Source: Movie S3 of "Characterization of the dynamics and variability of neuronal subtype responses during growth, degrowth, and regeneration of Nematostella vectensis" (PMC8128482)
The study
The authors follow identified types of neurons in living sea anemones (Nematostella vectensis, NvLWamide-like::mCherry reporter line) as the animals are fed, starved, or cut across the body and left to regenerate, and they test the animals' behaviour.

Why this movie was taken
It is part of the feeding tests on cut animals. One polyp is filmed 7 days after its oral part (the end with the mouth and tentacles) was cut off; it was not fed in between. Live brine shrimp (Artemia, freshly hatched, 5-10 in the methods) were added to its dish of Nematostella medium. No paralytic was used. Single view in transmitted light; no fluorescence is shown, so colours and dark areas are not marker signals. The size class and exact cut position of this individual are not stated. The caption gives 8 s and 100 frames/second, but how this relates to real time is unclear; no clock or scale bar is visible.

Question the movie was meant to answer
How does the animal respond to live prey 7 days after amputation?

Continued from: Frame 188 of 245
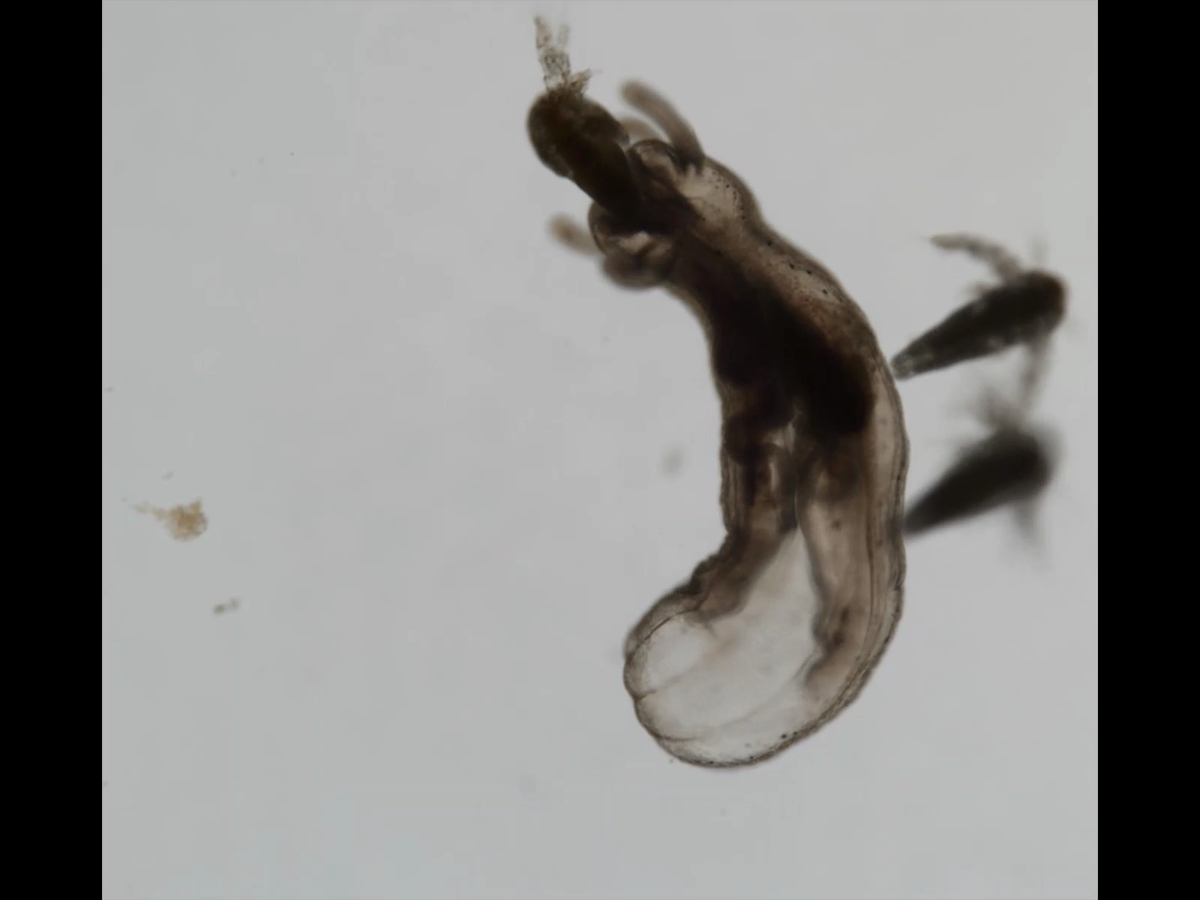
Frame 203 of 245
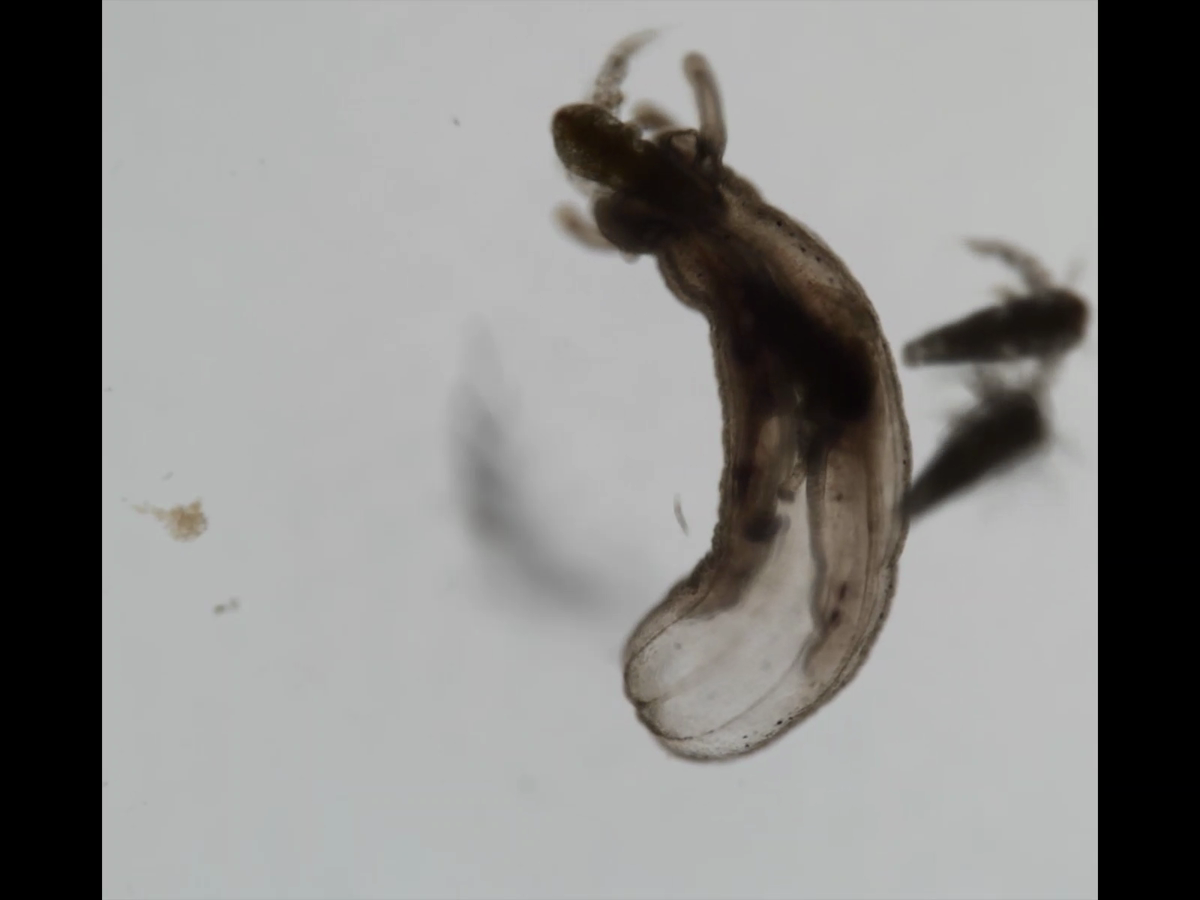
The polyp continues to take in the second nauplius tail-first, but slowly. Less of the prey's body shows beyond the tentacles by frame 203, while the oral tissue around its sunken end darkens and bunches. This gradual progress supports the swallowing reading, though the lip remains hidden. The exposed limbs bend to one side without vigorous beating. The wall under the crown first smooths, opening a clear strip beside the pharynx, then puckers late, so longitudinal muscle has probably relaxed and then tightened again.

The first bolus hardly descends, but the rounded folds beside and below it unbunch. A dark-tipped mesentery fold slides aborally along the lumen, leaving longer, slimmer folds. Relaxing mesentery muscle probably explains this, with gut fluid perhaps helping; the foot barely changes, making a large fluid shift unlikely.

The upper nauplius beside the column now has a clear gap between its tail and the wall, confirming that earlier contact was not firm capture. The lower one keeps its tail at the wall and pivots, still consistent with attachment.

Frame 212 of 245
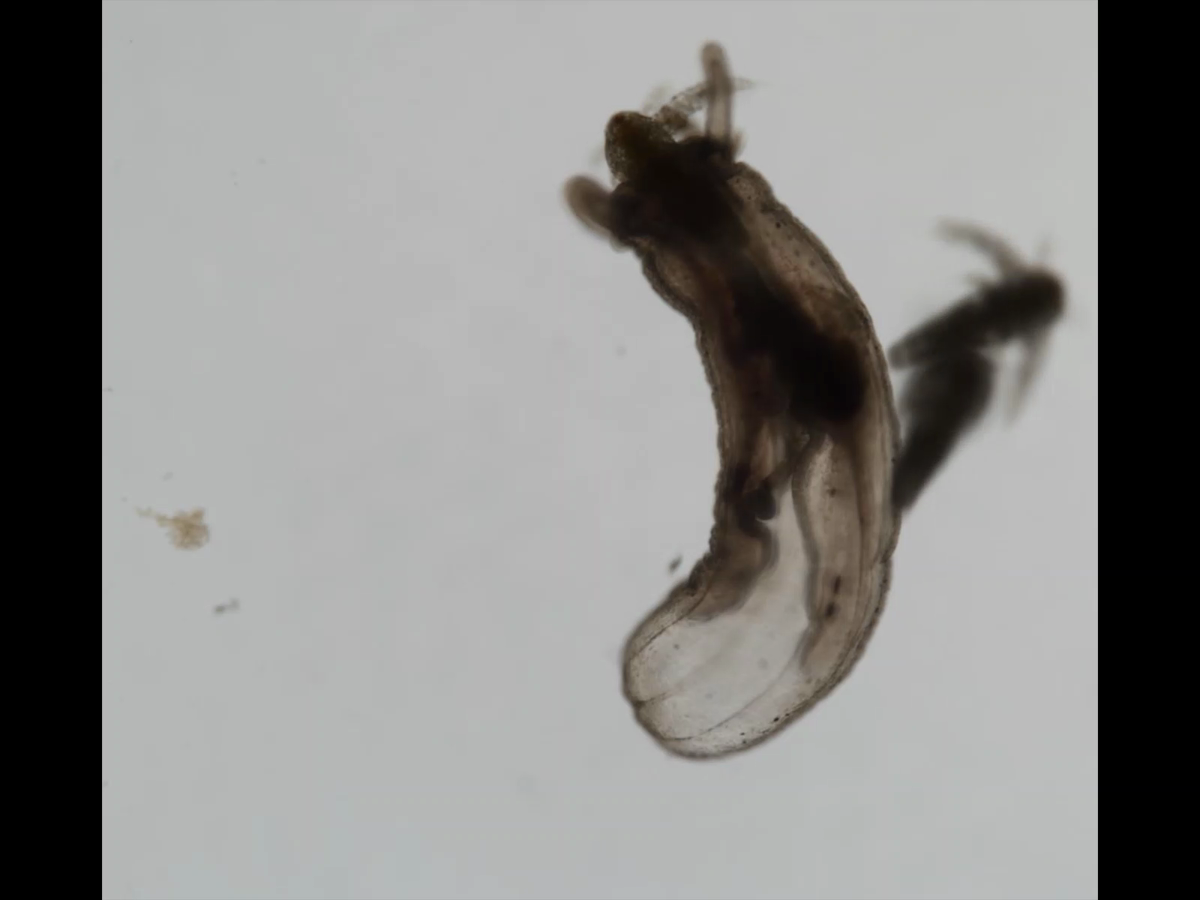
The polyp is swallowing the second nauplius faster, before the first meal has left the upper column, so the rebuilt mouth and pharynx can take prey in succession. The rounded front of the prey sinks steadily toward the crown until roughly half of what was exposed remains, while dark material in the head broadens and reaches further inward. Pharyngeal muscle and cilia are probably drawing it in. The limbs fold across the upright tentacle as the body descends, more like passive bending than swimming. The opposite tentacle shortens, thickens and closes in beside the prey, perhaps helping to hold it.

The first bolus rounds up but barely advances. Below it, a mesentery strand becomes distinct and the inner fold bulges into the lumen, probably from local mesentery contraction, since the foot hardly changes.

The lower nauplius at the column swings upward around its fixed tail and follows the wall as it shifts inward, further supporting attachment. The upper one tilts until the two overlap; whether they are entangled is unclear.

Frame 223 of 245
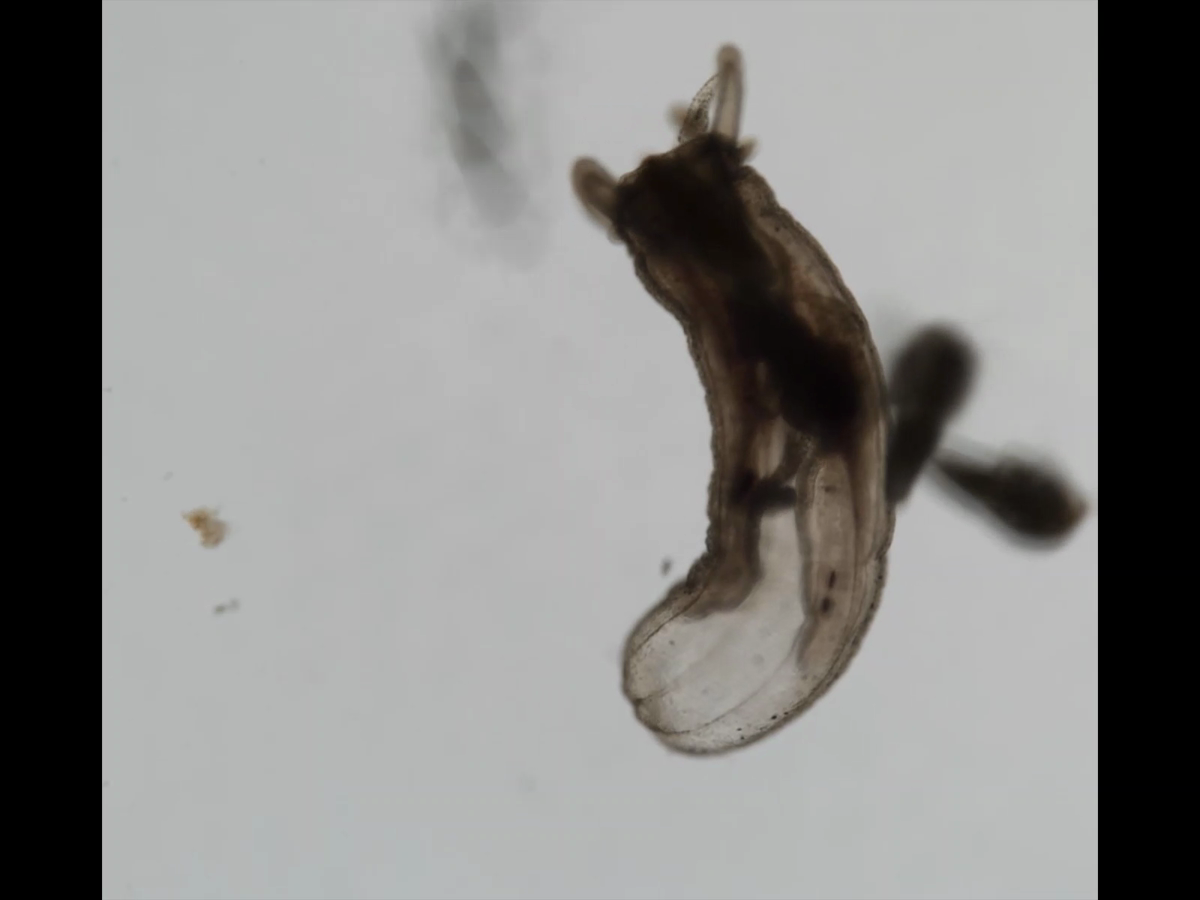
The polyp has nearly finished swallowing its second nauplius, with the first still lodged in the upper column. The prey's rounded front sinks steadily until, by frame 223, it lies below the rim of the crown and only limbs remain outside against the upright tentacle. Dark material now fills the head and reaches almost to the first bolus, so the rebuilt pharynx has probably stretched around a second load. The foot keeps its shape, pointing again to local pharyngeal muscle and cilia rather than a whole-body squeeze.

The first bolus barely advances. Below it, a dark-tipped mesentery fold reaches across the lumen toward the opposite fold, probably through local mesentery contraction, though contact with food is not shown.

Beside the column, the lower nauplius pivots with its tail still at the wall. The upper one swings widely, yet its tail stays against the lower animal and shifts from its head end toward its tail. This favours entanglement, perhaps in nematocyst threads or mucus, although overlap at different depths remains possible.

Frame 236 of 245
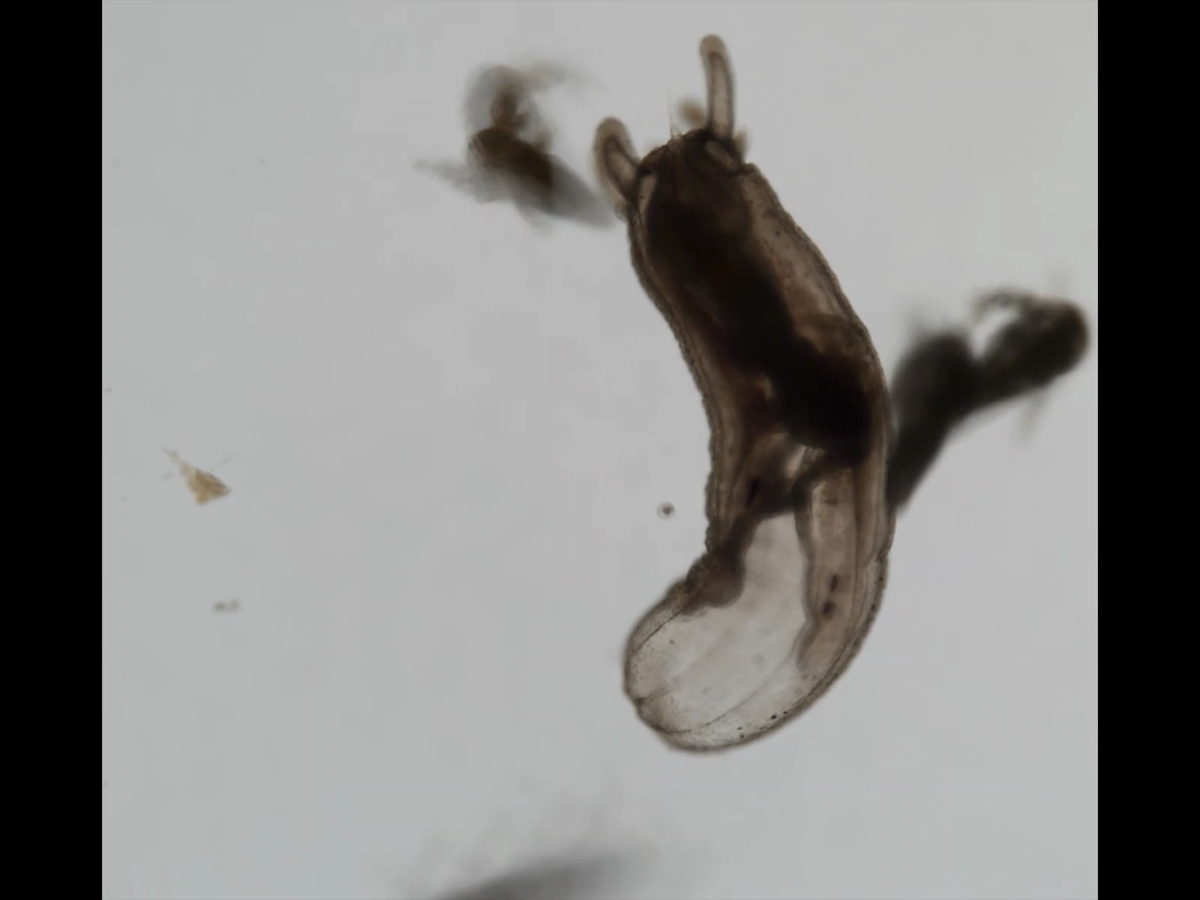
The polyp has now swallowed its second nauplius, so the rebuilt mouth has taken two whole prey in succession. The limbs left outside sink steadily until only fine tips show at the mouth by frame 236. The dark load moves inward until it almost joins the first bolus, while the head narrows and straightens and clear spaces reopen along its walls. The upper pharynx is therefore probably closing behind the load, with local muscle and cilia moving it, since the foot hardly changes.

Below the first bolus, which barely advances, the dark mesentery fold lengthens across the lumen and by about frame 232 forms a continuous band reaching the bolus's underside. Mesentery muscle may be bringing digestive tissue to the food, though overlap in depth could mimic contact.

Beside the column, the lower nauplius keeps its tail at the wall. The upper one swings through a wide arc with its tail still against the lower, strengthening the case for entanglement. A new swimmer nears the crown at frame 236; capture is not shown.

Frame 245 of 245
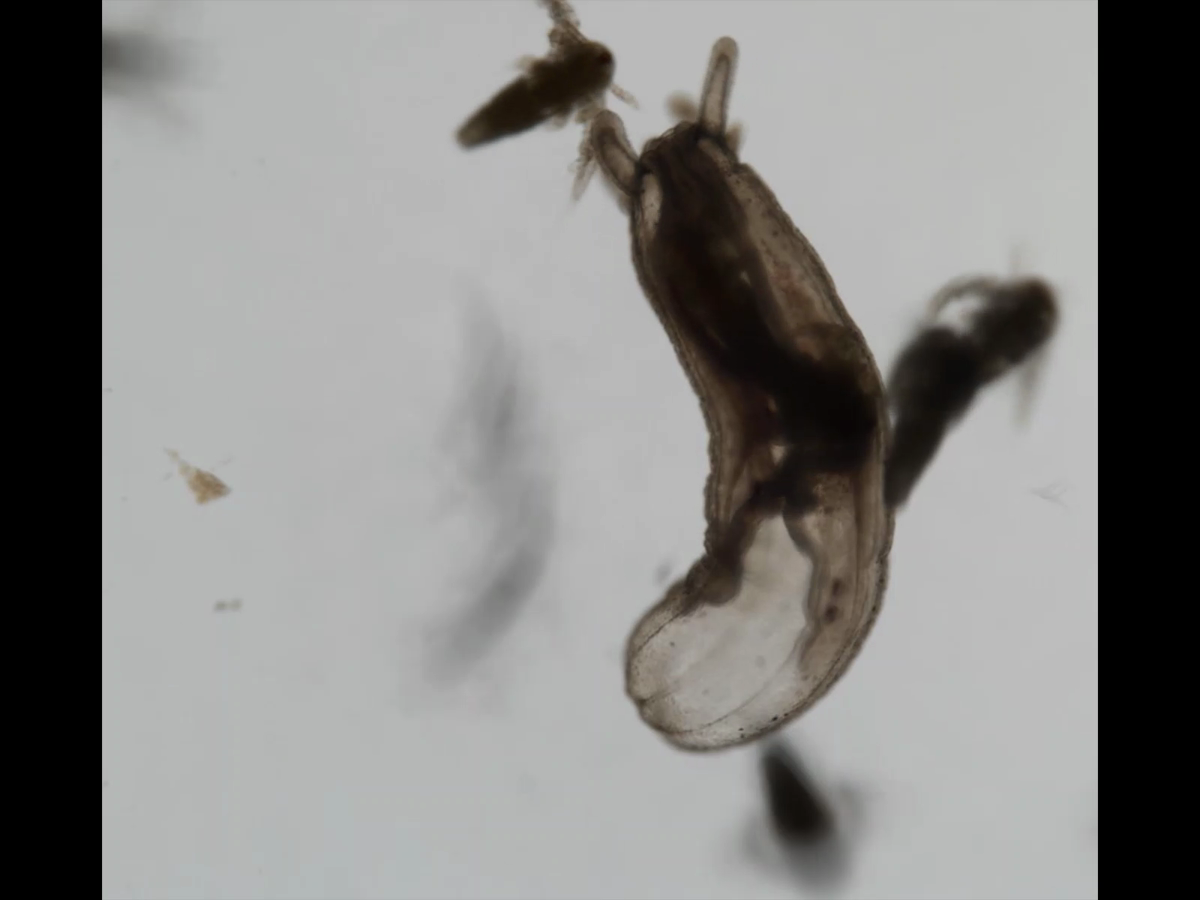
The polyp is probably catching another nauplius while packing its second meal deeper, so its rebuilt crown stays responsive with two prey already inside. The swimmer tumbles beside the crown until about frame 237, then its head end meets the prey-side tentacle by frame 240. By the end it has swung so that the base of its limbs, rather than its head, lies on the tentacle tip, but it has not left. Nematocysts may hold it by a limb, though no threads are visible, and six frames are too few to rule out a swimmer brushing past. That tentacle straightens toward the prey around frame 241, then rounds again, while the other leans away and partly returns. Prey tugging, touch-triggered bending or both could explain this. The upper column does not narrow, although it had begun to do so within about four frames of each earlier contact.

Inside, the last limb tips vanish from the mouth and the second load merges with the first. The upper pharynx closes behind it into lengthwise bands, while the foot barely changes, again favouring local transport. Below, mesentery folds thicken and converge under the food, probably by muscle contraction; digestion itself is not shown.

Within 7 days, then, this animal has regrown an oral end that captures and swallows live prey repeatedly.

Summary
The polyp captures prey with its tentacles, swallows through its rebuilt mouth and pharynx, and uses its fluid-filled gut as a hydrostatic skeleton. Real time is uncertain, so times are frame numbers; swimmers leave smeared, overlapping images within single frames, so 100 frames/second is unlikely to be the recording rate. Before any catch, a peristaltic ring ran to the foot and the foot refilled (1-29), probably as circular muscle squeezed gut fluid back and forth. A nauplius met the crown at about 42 and stayed (48-56), probably tethered by nematocysts. The upper column narrowed to about 60% of its width, eased, and tightened again briefly (87-92) while the crown turned the prey across the mouth. The last limb went in by about 121 and the prey was clear of the mouth by 127. By about 157 the pharynx had closed above it, so the food had very probably entered the gut cavity.

A second nauplius was held from 154, turned, and swallowed tail-first (about 184-236) while the first was still in the upper column. The second load then merged with the first, and mesentery folds converged beneath the food. A third nauplius was probably caught from about 240. The foot changed little during most of both swallows, which favours local oral transport, but it contracted and refilled around them (143-168 and 173-188).

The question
Seven days after amputation, this polyp responds to live prey with a complete feeding sequence: it holds, repositions and swallows two whole nauplii, then probably catches a third. The movie answers clearly for this individual. Holding shows best at 48-56 and 154-164, swallowing at 107-127 and 184-236, and the last contact at 240-245. A companion recording of the same animal 90 minutes later, whose caption reports two Artemia being digested, shows dark food masses in the gut; the third contact is not shown to end in swallowing.

The movie does not show nematocyst discharge, digestion, or which neurons act. With no uncut animal or earlier time point here, it cannot say whether feeding is as fast or efficient as normal, when it returned, or how many regenerates feed. In other work, regenerating polyps could feed by about 4 days (PMC3553063). The amputation itself is known only from the background.

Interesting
1. The polyp caught and swallowed again with its upper column still loaded (154-245). One meal may not quickly suppress feeding, perhaps because the animal was unfed after the cut; in uncut Nematostella, 5 days without food raises stinging (PMC10617991). The sequence is clear, the explanation is a guess. Counting successive captures in fed and starved, cut and uncut polyps would test it.

2. A nauplius kept its tail at the column wall while beating and following the wall's movements (about 115-245), yet was not carried to the mouth. Column cnidocytes or mucus may hold prey without triggering tentacle transfer. Attachment is probable, its cause unknown. High-magnification imaging, nematocyst staining and gentle rinsing would test it.

3. The upper column began to narrow about four frames after each of the first two contacts (46-56 and 158-168). Touch or prey chemicals may trigger this, but each squeeze also coincided with the foot refilling after a contraction that began before contact, the third contact brought none within the movie, and the companion recording shows a strongly narrowed upper column with no prey at the tentacles. A rhythmic fluid exchange is therefore at least as likely. Comparing timing with and without prey, alongside calcium imaging of nerves and muscle, would test it.

